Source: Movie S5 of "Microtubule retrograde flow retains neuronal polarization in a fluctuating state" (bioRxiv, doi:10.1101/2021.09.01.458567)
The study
The authors film cultured hippocampal neurons from embryonic mice (E16.5 to E17.5) to ask how the microtubules inside neurites (the projections of the cell) behave as a neuron develops and forms an axon.

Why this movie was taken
Repeated photoconversion of labelled tubulin is toxic to neurons, so for long-term imaging the authors followed a microtubule minus-end binding protein in all neurites at once. One neuron, imaged from about one day in culture, no drug treatment described. Left panel: CAMSAP3 fused to mNeonGreen, marking microtubule minus ends. Right panel: the same cell with tandem-mCherry filling the cytosol, showing cell shape. Both are shown in white on black. Spinning disk microscope, 60x objective. The printed clock (h:min) runs from 00:00 to 15:46 h. A scale bar is at lower left; its length is not stated for the movie (20 µm in the matching figure overview). A white arrow is present in both panels in the late frame; the caption does not explain it.

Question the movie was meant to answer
How do CAMSAP3 signals move along the neurites over time, and does this movement differ between neurites or change as the cell's shape changes?

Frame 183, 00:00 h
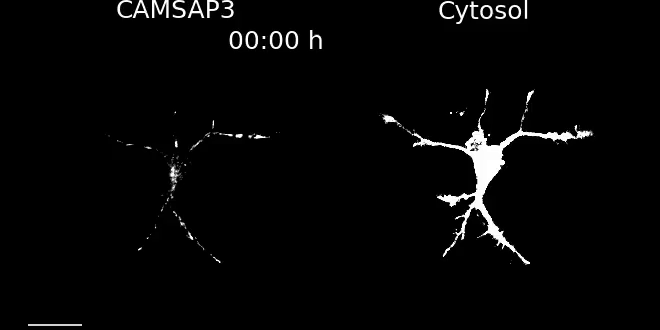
This young hippocampal neuron, about a day in culture, has sprouted several neurites but no obvious axon, so it probably sits at or near the stage before polarity is fixed. Several processes of broadly comparable reach leave the soma, some directly and others from a tapered trunk that splits close to the cell body; some carry side branches, filopodia-like spikes or widened, growth-cone-like ends.

Microtubules support these neurites and serve as tracks for transport. In neurons, most are not anchored at the centrosome, and CAMSAP proteins bind and stabilise their free minus ends, often coating a short stretch of lattice. Accordingly, CAMSAP3 forms discrete puncta and short streaks along the shafts, plus a cluster in the soma. Minus ends therefore already lie far out in several neurites, with especially strong streaks in the distal part of one long, branched neurite, while a short, broad process on the trunk shows little signal.

Because CAMSAP3 marks stay with microtubules, their drift can reveal whether the array slides toward the tip or the soma, although minus-end growth, or loss and new formation of ends, could also shift the pattern. One frame gives no direction. The cytosol fill will show whether any movement accompanies growth, retraction or emergence of an axon.

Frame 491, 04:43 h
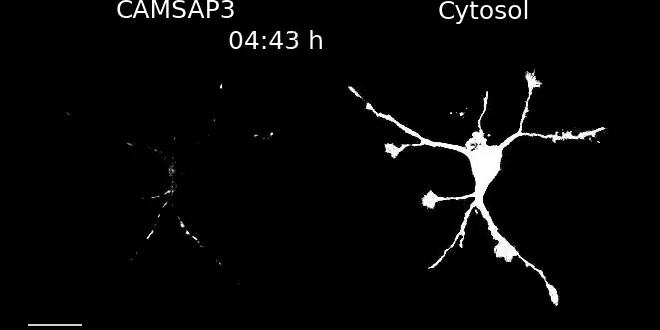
The neuron carries its microtubules back toward the soma in nearly every neurite, even while tips grow and withdraw. CAMSAP3 puncta keep appearing in the outer shafts and then travel somaward together, mostly at about 0.4–1 µm/min (taking the bar as 20 µm). Signal far out at 04:43 is therefore mainly new or freshly positioned supply, not an array pushed outward. Photoactivated tubulin in rat hippocampal neurons shows the same mostly retrograde network movement before polarity, with occasional reversals (PMC9635826). Reversals occur here too: the shorter fork neurite's distal streak moves outward for about half an hour until 03:00, and the longer fork neurite's array stalls between about 02:45 and 03:40.

Array flow is thus separate from length. The long neurite opposite the brightest CAMSAP3 branch gains length after a setback, and its stub becomes a side branch with a growth cone, while its CAMSAP3 slides back. The thin process above the soma and the short trunk process cycle without lasting polarity.

Growth follows swellings instead. At 00:54 and 04:11 one runs out along the longer fork neurite, and another is under way at 04:43. Their 3–4 µm/min resembles actin waves, which reach 2–3 µm/min (PMC4805541), but actin is unlabelled.

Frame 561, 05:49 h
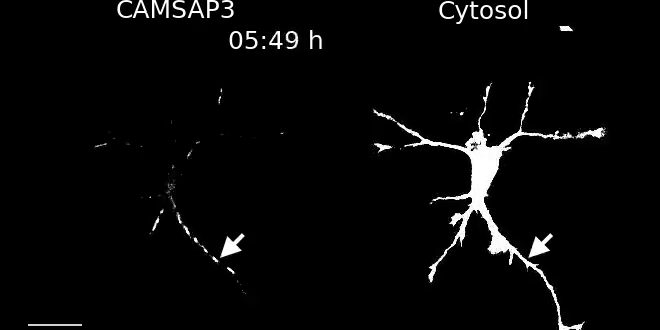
One neurite is pulling ahead: the longer process beyond the trunk fork extends to the field edge within about 25 minutes, so its later growth cannot be measured fully. Its shaft swelling runs into the tip in about seven minutes, and the growth cone then enlarges and advances; further swellings leave at about 05:23 and 05:35. That fits actin waves delivering growth material, although actin is not seen.

The CAMSAP3 front follows in the wake of the swelling, reaching its farthest point around 05:17, still behind the tip. Puncta nearer the soma keep sliding somaward meanwhile, so the array does not move outward as one block. The chain more likely lengthens at its outer end, by a brief outward slide of the distal microtubules or by new marked minus ends there.

The long neurite on the opposite side shortens abruptly and its CAMSAP3 slides toward the branch point, but flow runs somaward in growing neurites as well, so it need not cause the retraction. Its side branch lengthens and gains a streak that soon slides back. The shorter fork neurite regrows until about 05:38, then partly withdraws, while its streaks travel somaward at about 0.6 µm/min throughout. The lead in growth may herald axon selection, but array direction does not yet distinguish it.

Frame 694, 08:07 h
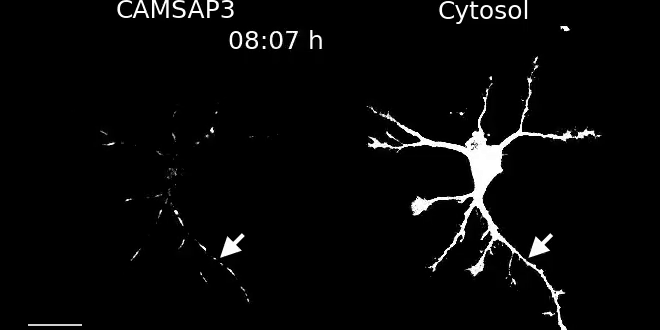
The leading neurite now slows the return of its microtubules and starts to branch. Early in this stretch its puncta slide somaward at up to about 0.5 µm/min; by 07:20–08:07 they move at only 0.2–0.3. Puncta beyond the arrow entered near the field edge and are drifting back, so the looser, longer chain reflects new distal supply plus slow retrograde flow, not outward travel. Reduced retrograde flow also marks axons in other hippocampal cultures (PMC9635826), although flow here has not stopped.

A last large swelling runs along the shaft past the arrow at 06:20–06:30. The shaft site where swellings set off then flattens into spiky protrusions and a branch emerges there, with a broad growth cone by 07:19. A second branch, just soma-side of the arrow, lengthens quickly around 06:37–06:55, then thins. CAMSAP3 streaks lie in both branches by the end, after the growth cones formed.

Other neurites stay plastic. The short trunk process swells a growth cone near 06:00, loses it, and rebuilds a broad one from about 07:50 with new CAMSAP3 behind it. The shorter fork neurite's distal streak moves outward between about 06:55 and 07:20, then turns back, so brief reversals can occur without lasting growth.

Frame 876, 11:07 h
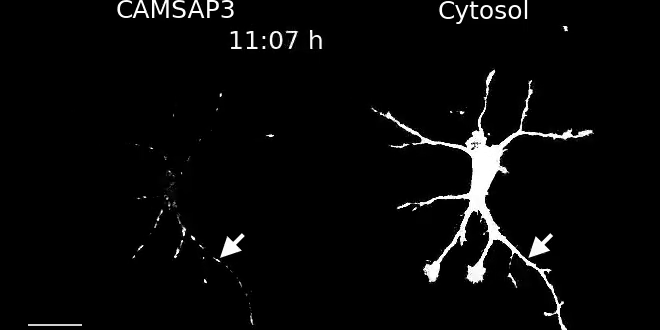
The leading neurite brings its retrograde microtubule flow almost to a crawl, while most of its rivals keep theirs. Its puncta move somaward at about 0.2 µm/min at first and at 0.1 or less after 10:00, whereas those in the neurite across the fork still travel at about 0.4. The marked front falls back until about 09:00, and new puncta then enter the distal shaft, reaching the field edge by about 10:45. The tip is out of view, so growth itself cannot be judged.

The branch soma-side of the arrow shows the opposite direction for a while: its streak moves outward about 8 µm behind an expanding growth cone between 08:20 and 09:00, then drifts part of the way back as the branch thins. Growth cone and array can therefore move together, but not always.

Elsewhere CAMSAP3 keeps passing toward the soma. The long neurite opposite and the short trunk process repeatedly gain distal puncta that slide back, the latter despite little shortening. The shorter fork neurite lengthens and pulls back in cycles, ending with a dense chain that is itself moving somaward behind a broad growth cone. In the upright branch one streak slides into the soma by about 08:35 and fresh distal puncta replace it, so later signal lies farther out although the branch shortens.

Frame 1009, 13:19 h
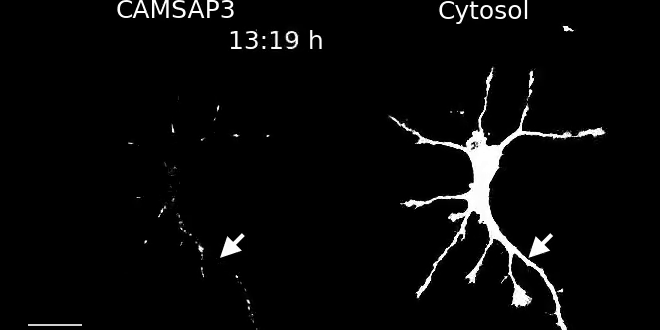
The leading neurite's microtubule array is now nearly stationary, while its branch feeds minus ends back into it. Beyond the arrow the spaced chain barely moves from 11:07 to about 13:00, apart from a small outward shift near 12:40. The branch just soma-side of the arrow regains a growth cone by 11:31 and later broadens it, yet from about 12:05 its bright CAMSAP3 streak slides out of the branch, crosses into the parent shaft by 12:35 and continues toward the soma. More puncta follow the same route, so the branch supplies the parent here instead of diverting its microtubules.

A gap opens near the arrow because the puncta there slide somaward to the branch point while the outer chain stays put. No local loss of CAMSAP3 is needed to explain it.

The neighbouring rivals keep a faster return flow. The neurite on the fork's other arm reaches its full length around 12:13, collapses by about 12:30, and extends and shortens again, while its streaks move somaward at about 0.4 µm/min. In the short process between the two, the chain drains toward the parent at about 0.25 µm/min as its growth cone narrows. Slow flow plus early length makes the leading neurite the best axon candidate, though unproven.

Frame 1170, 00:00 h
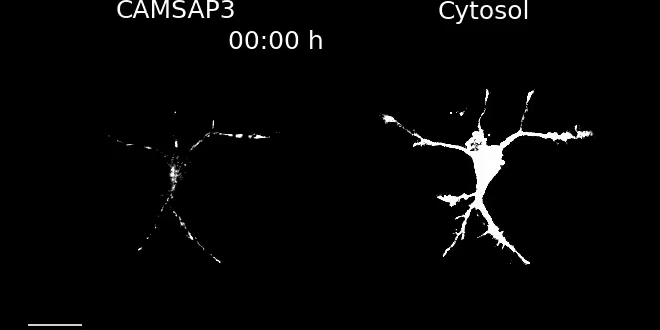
The leading neurite's array resumes a slow drift toward the soma, and this refills the gap near the arrow from the outside. Puncta that lay about 10 µm beyond the arrow at 13:20 move inward at roughly 0.1 µm/min and reach it by about 15:00; others follow in order, keeping their spacing, as expected for one array moving together. The bright streak on the soma-side of the arrow meanwhile slides on toward the fork. Minus ends are thus passing homeward through the gap, not being sent out across it.

The branch soma-side of the arrow loses its broad growth cone and has a thin shaft by 14:13. Its CAMSAP3 keeps sliding into the parent at 0.2–0.3 µm/min, leaving faint signal behind.

Rivals remain active. The fork's other arm carries outward-running shaft swellings, as around 13:43, then regains length and a growth cone that is large by 15:31, while its CAMSAP3 still flows somaward several times faster than in the leading shaft. A stub beside it broadens into a lamella, and the soma sprouts a short process. Polarity is not demonstrably fixed.

The last frame is the movie restarting at 00:00, not retraction. Against it, the leading neurite has grown well beyond its original tip, and marked minus ends now lie much farther out.

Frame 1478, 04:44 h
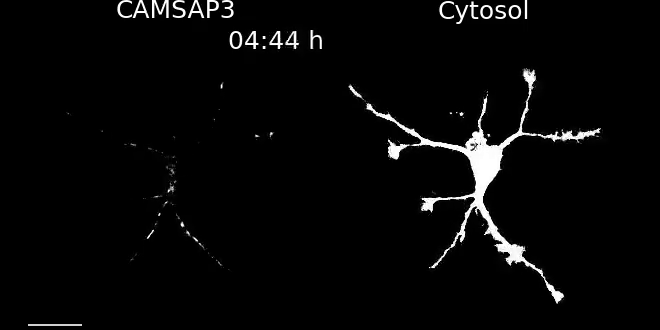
This stretch replays the neuron's first hours, so nothing has retracted; it shows how a neurite can extend while its microtubules flow back. In the upright branch, streak after streak of CAMSAP3 appears in the outer shaft and then slides to the soma, notably from about 01:20 and from 02:20. The starting points lie farther out as the tip advances, so the signal seems to climb the branch although each streak travels the other way. Plus-end growth and new minus ends farther out could keep replacing what is lost.

The future leading fork neurite does the same at about 0.5–0.6 µm/min. Its tip surges by 02:08, withdraws by 03:02 and surges again by 04:44 behind a swelling that runs outward along the shaft. Its flow pauses between about 02:45 and 03:40, when the distal streak hovers near the tip; the streak is then swept inward before the last surge. Tip advance thus does not need an outward-moving array.

In the shorter fork neurite, the distal streak moves outward from about 02:35 to 03:00, holds, then returns from 03:40. Both arms also show somaward flow at the same time, so their shared fork does not enforce opposite movement.

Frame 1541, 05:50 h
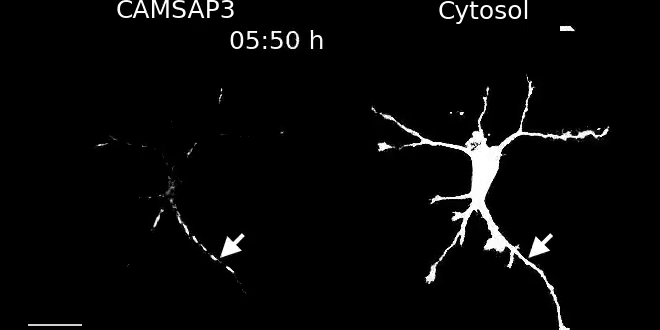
This repeats the interval already described, so the leading neurite surges to the field edge as before; the replay shows that its fork sibling moves microtubules in the same, somaward direction. The sibling extends behind a broad growth cone until about 05:38, yet streaks appearing in its outer shaft slide to its base within 30–40 minutes, about 0.6 µm/min. The brief shortening after 05:38 leaves this flow unchanged, so the position of its brightest streak reflects where that streak is on its way in.

In the leading neurite, the inner puncta also slide somaward, while the outer end of the chain extends until about 05:17 and new puncta fill the shaft near the arrow. It therefore gains a dense chain by supply at the outer end, not by outward sliding of the whole array.

The long opposite neurite shortens within the first 12 minutes and its CAMSAP3 keeps sliding back, as it also did during growth.

The shaft swellings do travel: one runs outward past the arrow site at 05:23–05:30 and another at 05:35–05:43, each at 3–4 µm/min. New ones form at the same soma-side site, so frames 12 minutes apart can make them look fixed. Actin waves with branch-like lamellae fit this best.

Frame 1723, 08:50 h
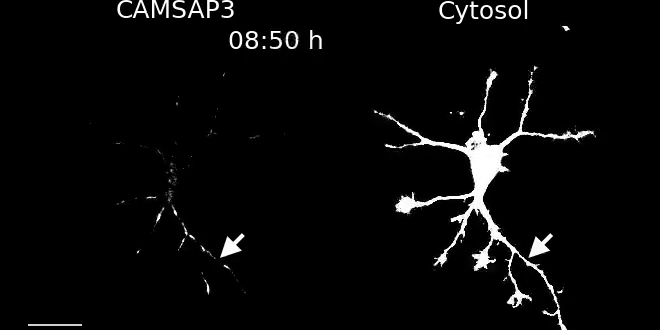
The leading neurite turns two shaft sites into branches while its own microtubule flow slows. Until about 06:30 swellings start at the soma-side site and run out past the arrow; after that no comparable swelling crosses the shaft, and the same site narrows into a process, fades back at about 08:25 and builds a new growth cone by 08:50. Nearer the arrow, an early spike is lost by 06:20; a branch emerges there by 06:50, lengthens, and ends with a broad, splayed tip. The activity that fed the tip may thus be captured at branches.

Shape leads the marked minus ends. Clear streaks enter these outgrowths only after they have formed, by about 07:30–08:00. The streak in the arrow-side branch then moves outward about 8 µm with its growth cone between 08:20 and 08:50, a real local reversal. Meanwhile the parent's puncta still drift somaward, slowing from about 0.5 to 0.2 µm/min, so its chain thins mainly because they move on.

The short trunk process carries only transient growth cones until 07:50, then lengthens behind a large one. CAMSAP3 appears behind that cone and slides somaward, so its spread along the shaft is not outward movement.

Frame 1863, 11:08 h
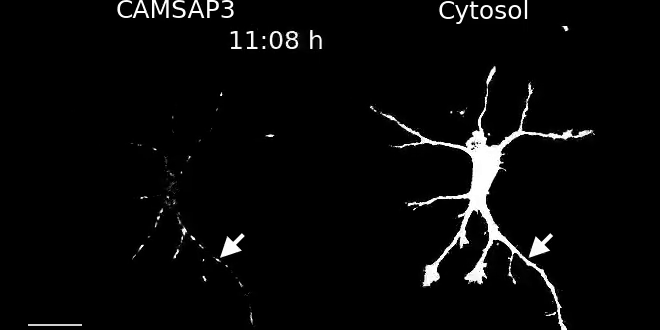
The neuron's two new branches now part ways in shape and in microtubule movement. The one nearer the arrow loses its splayed tip and shrinks within 24 minutes, stays thin through a brief re-extension near 10:20, and is short by 11:08. Its CAMSAP3 streaks retreat only a few micrometres, so the array nearly stalls while the tip collapses. The branch nearer the soma keeps a fluctuating growth cone and a strong CAMSAP3 chain, but each streak appears in its outer part and slides into the parent at 0.1–0.25 µm/min. Its chain is being replaced as it drains; it is not a fixed scaffold.

The leading neurite's puncta creep somaward at about 0.1 µm/min or less. New puncta fill the distal shaft and lie at the field edge by 10:44, so the marked front moves out by supply from the distal end while individual marks drift in.

The shorter fork neurite collapses and re-forms its growth cone after outward-running swellings, as at 09:00, 09:50 and 11:00, while CAMSAP3 flows somaward at about 0.4 µm/min. The short trunk process also rebuilds its cone repeatedly, and its puncta slide back too. Growth cones thus cycle on swellings, largely independently of the array.

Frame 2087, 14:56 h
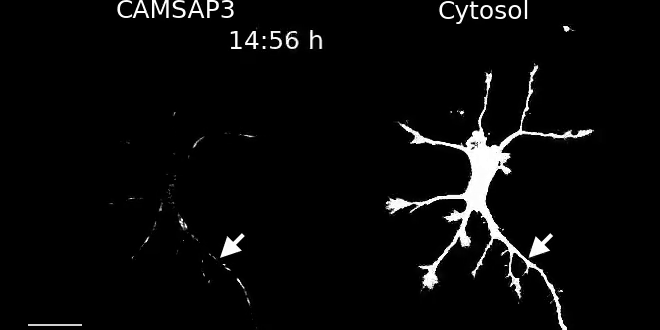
The leading neurite first holds its array nearly still, then lets it drift slowly home. Until about 13:00 the chain beyond the arrow hardly moves; the gap near the arrow forms as the puncta there slide to the branch point. From 13:10 the outer puncta move somaward at about 0.1 µm/min, close in on the arrow by 14:20–14:56 and so begin to refill the gap from outside.

The branch beside the arrow regrows by 11:44 and carries a broad cone through 13:38, yet its streaks empty into the parent from about 12:05, then it shrinks. The branch nearer the soma keeps its length while its chain drains at about 0.25 µm/min and its cone finally goes. Marked minus ends therefore neither preserve a branch nor leave only when it retracts.

Other arrays move somaward as well. Streaks in the upright branch and its neighbouring arm hover near the tips until about 12:50, then slide past their junction to the soma by about 14:20, and new distal streaks replace them. Such long stalls show that slow flow is not unique to the leading neurite, but here they end. The short trunk process grows a large cone and gains new distal puncta that slide back. The long opposite neurite shortens, while the soma sprouts a new lamella.

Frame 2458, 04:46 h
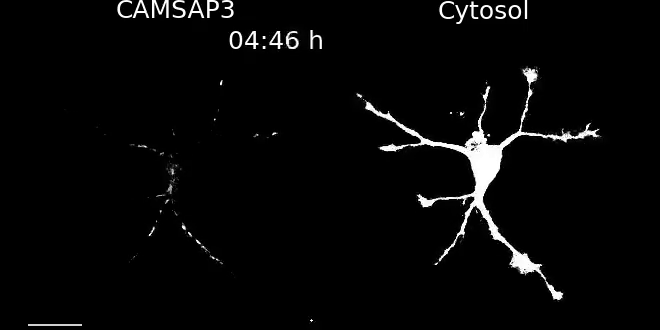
The movie has restarted, so the shorter, less branched cell is its earlier self; this pass shows that array flow is shared while tips cycle on their own. The two fork arms both lengthen and shorten repeatedly. At some moments they do so oppositely, as when the future leading neurite is short at 01:40 and longer again by 02:40, but over these hours their lengths show no consistent inverse relation, so a push-pull between arms is not supported. In both, CAMSAP3 mostly travels somaward at about 0.5–0.6 µm/min, with short stalls or outward moves in the middle hours.

The upright branch and its neighbouring arm show the flow most clearly. Bright distal streaks hover near the tips, then both arms deliver them through their shared trunk into the soma between 03:48 and 04:12, the fastest at nearly 2 µm/min. The trunk is left almost empty, and new puncta appear near the tips from about 04:08. This is a retrograde sweep followed by distal replenishment, as the continuous path of each streak shows.

The long opposite neurite sprouts its side branch with a growth cone by 04:46. CAMSAP3 has just slid past that branch point toward the soma, so outgrowth again precedes clear minus-end entry.

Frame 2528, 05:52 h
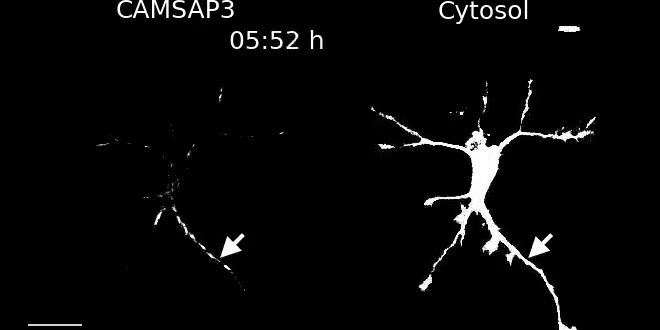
The neuron grows in pulses that travel along its neurites. In the leading neurite, swellings form at one soma-side shaft site and run outward at 3–4 µm/min, at about 05:23 and 05:35, with a new one at 05:47. This explains both why a broad patch recurs near that site and why one beyond the arrow keeps vanishing as the shaft farther out thickens: one travelling structure, probably an actin wave, seen at different points. At 05:16–05:28 the sibling arm and the short trunk process carry broad growth cones that have collapsed by about 05:40; swellings in other work enter neurites at seemingly random times (PMC4805541), so shared limiting material is possible but unproven.

Microtubules move differently. In the sibling, a distal streak shifts slightly outward until about 05:05, then streaks slide to the base at about 0.6 µm/min while the tip still advances to about 05:38. Somaward flow therefore neither predicts nor requires shortening. The leading neurite's foremost puncta extend until about 05:17, then hover or fall back, with inner ones sliding somaward. Its dense chain near the arrow at 05:52 contains many marked minus ends that are held in a moving array, not yet a stationary one.

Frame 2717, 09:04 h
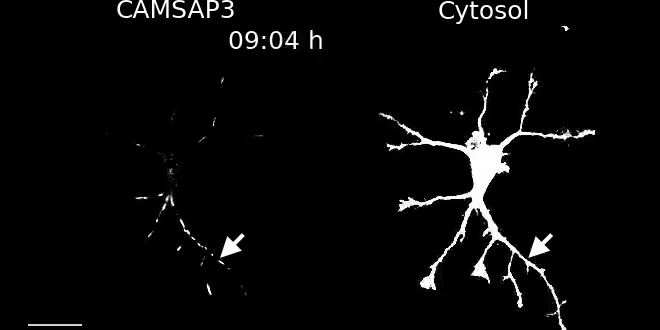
The leading neurite branches as its retrograde flow slows. At 06:20 a lamella spans the soma-side shaft site and a swelling runs on past the arrow to reach the distal shaft by about 06:30; by 06:58 each of two sites has its own growth cone. The soma-side branch flares at 07:28, withers by 08:28 and rebuilds a cone by 09:04, whereas the branch beside the arrow thins at 07:58, swells at 08:28, then slims. Competition for growth material could explain this one alternation. Marked minus ends follow later: a streak in the arrow-side branch moves outward between 08:20 and 09:00, after its cone formed.

In the main shaft, new puncta lie near the field edge between about 06:20 and 07:30, then drift somaward at about 0.2–0.3 µm/min. This drift, not loss, is why the visible front lies closer in by 09:00. Flow is slower than the 0.5 or so seen at the start of the interval.

In the sibling, distal CAMSAP3 moves outward between about 06:55 and 07:20, then slides back at about 0.4 µm/min, while the tip extends and shortens several times and finally regains a cone. The process above the soma lengthens; the CAMSAP3 it gains also slides toward the soma.

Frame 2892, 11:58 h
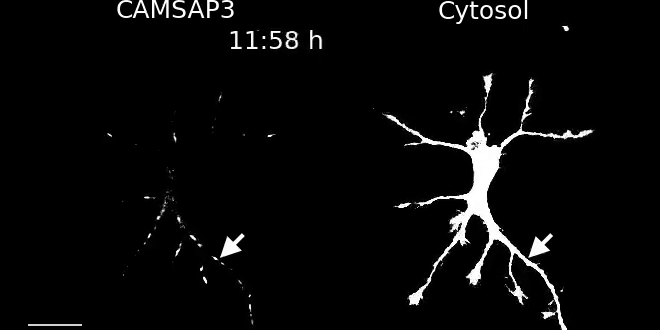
The leading neurite's array comes nearly to rest while neighbouring growth cones rise and fall on a faster cycle. Its puncta creep somaward at about 0.1 µm/min until roughly 11:00, then scarcely move. New puncta appear toward the field edge from about 10:40, so by 11:58 a spaced chain occupies that distal shaft. Since the existing marks do not advance, supply from beyond the field or local formation explains this better than outward sliding.

The branch beside the arrow nearly withers between 09:58 and 10:58, then rebuilds a cone by 11:28, but its CAMSAP3 streaks persist with little movement throughout. The soma-side branch also thins briefly near 10:08 before regaining its cone, so strict turn-taking through competition is unlikely.

The sibling withdraws by 10:28, then extends far by 11:28 after shaft swellings near 11:00 and 11:30. Its streaks keep flowing somaward, and marked minus ends appear well out only near 11:58, again trailing the tip.

The arm neighbouring the upright branch barely changes length, and its distal punctum stays near the tip from 09:34, a long local stall. Opposite, both branches shorten from about 10:55, while a distal CAMSAP3 streak slides somaward at about 0.4 µm/min and reaches their branch point by 11:58.

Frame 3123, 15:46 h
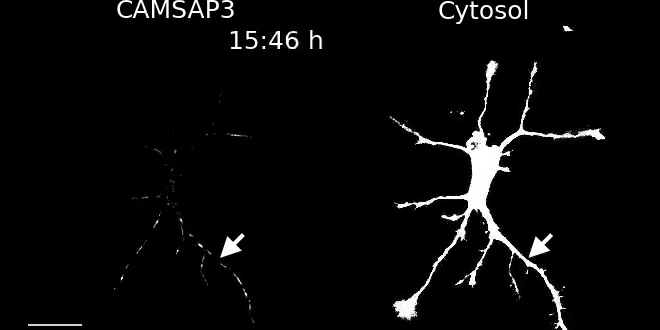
The neuron ends with its leading neurite moving microtubules much more slowly than most rivals, but without a demonstrably fixed axon. At 12:05–12:35 the branch just soma-side of the arrow empties a bright streak into the parent, where it moves on toward the soma, and at 13:16 a gap lies near the arrow. From then on the outer puncta drift inward at about 0.1 µm/min, keep their order and pass the arrow by 15:00–15:46, so the gap refills from the distal side. That branch loses its broad cone after 13:52 and thins, while its remaining streaks also slide into the parent.

The sibling arm shortens and re-forms its cone several times with outward-running swellings, then advances from about 14:50 to an exceptionally large cone. Its CAMSAP3 flows somaward at 0.3–0.4 µm/min even so, and a new streak appears far out only after 15:40, again trailing the tip. The lamella at its base collapses into a thin process meanwhile.

Arrays elsewhere return too. Opposite, successive streaks slide from the distal shaft to the soma as the tip thins, and in the arm beside the upright branch the streak that had hovered near the tip slides back from about 12:50, although the arm lengthens later. Retrograde flow thus persists in growing and shrinking neurites alike.

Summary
This neuron keeps its microtubule arrays moving toward the soma, and its leading neurite slows that movement after growing out. CAMSAP3 puncta appear in outer shafts and slide inward in nearly every neurite, at about 0.4–1 µm/min early (bar taken as 20 µm), whether the tip grows or shrinks. At 00:00 several neurites compete. Shaft swellings, probably actin waves, run outward at 3–4 µm/min; after one reaches the leading tip at 04:48, that neurite grows to the field edge, with its CAMSAP3 front following until about 05:17. From about 06:30 to 09:00 shaft sites become branches, and leading-shaft flow falls from about 0.5 to 0.2 µm/min, then to 0.1 or less after 10:00. Its sibling keeps about 0.3–0.4 and cycles in length, ending with a very large growth cone. The leading neurite is the best axon candidate, but polarity is not demonstrably fixed.

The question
Largely answered for this cell. CAMSAP3 moves mainly retrogradely in all neurites, with short stalls and reversals, such as the sibling's outward moves before 03:00 and 07:20 and the arrow-side branch at 08:20–09:00. Movement differs between neurites: from about 07:00, some two hours after outgrowth, it slows persistently in the leading one. It is only loosely tied to length. The selectivity is less sure, because distal streaks in the upright branch and its neighbour also stall for an hour or more before sliding back. In companion movies, photoconverted tubulin patches move somaward in neurites without an axon and in a minor neurite, but hardly in an axon, so the drift is probably microtubules moving, not only minus-end growth. Other work agrees: mostly retrograde flow before polarity, strongly dampened in the axon (PMC9635826). The motor or anchor responsible is not visible here.

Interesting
1. Slowing follows the growth surge; it does not precede it, so it may stabilise an axon choice already begun. Sure of the order in this one cell, unsure of cause. Test: photoconvert tubulin in leading and minor neurites through outgrowth, then anchor microtubules in a minor neurite early; anchoring all neurites raised the number of axons elsewhere (PMC9635826).

2. The gap near the arrow (12:55–15:46) forms as inner puncta leave and refills as outer ones drift inward; the arrow-side branch also empties into the parent at 12:05–12:35. Sure of direction, unsure where the distal minus ends come from. Test: image EB3, CAMSAP3 and photoconverted tubulin together at the tip; deplete γ-tubulin or augmin to test local formation.

3. Swellings cross the leading shaft until about 06:30, then no comparable one is detected there while branches grow from their starting site; in the sibling they continue to the end. Branches may capture waves. Fairly sure of the pattern, unsure of mechanism. Test: image actin every minute and activate or inhibit Rac1 locally.

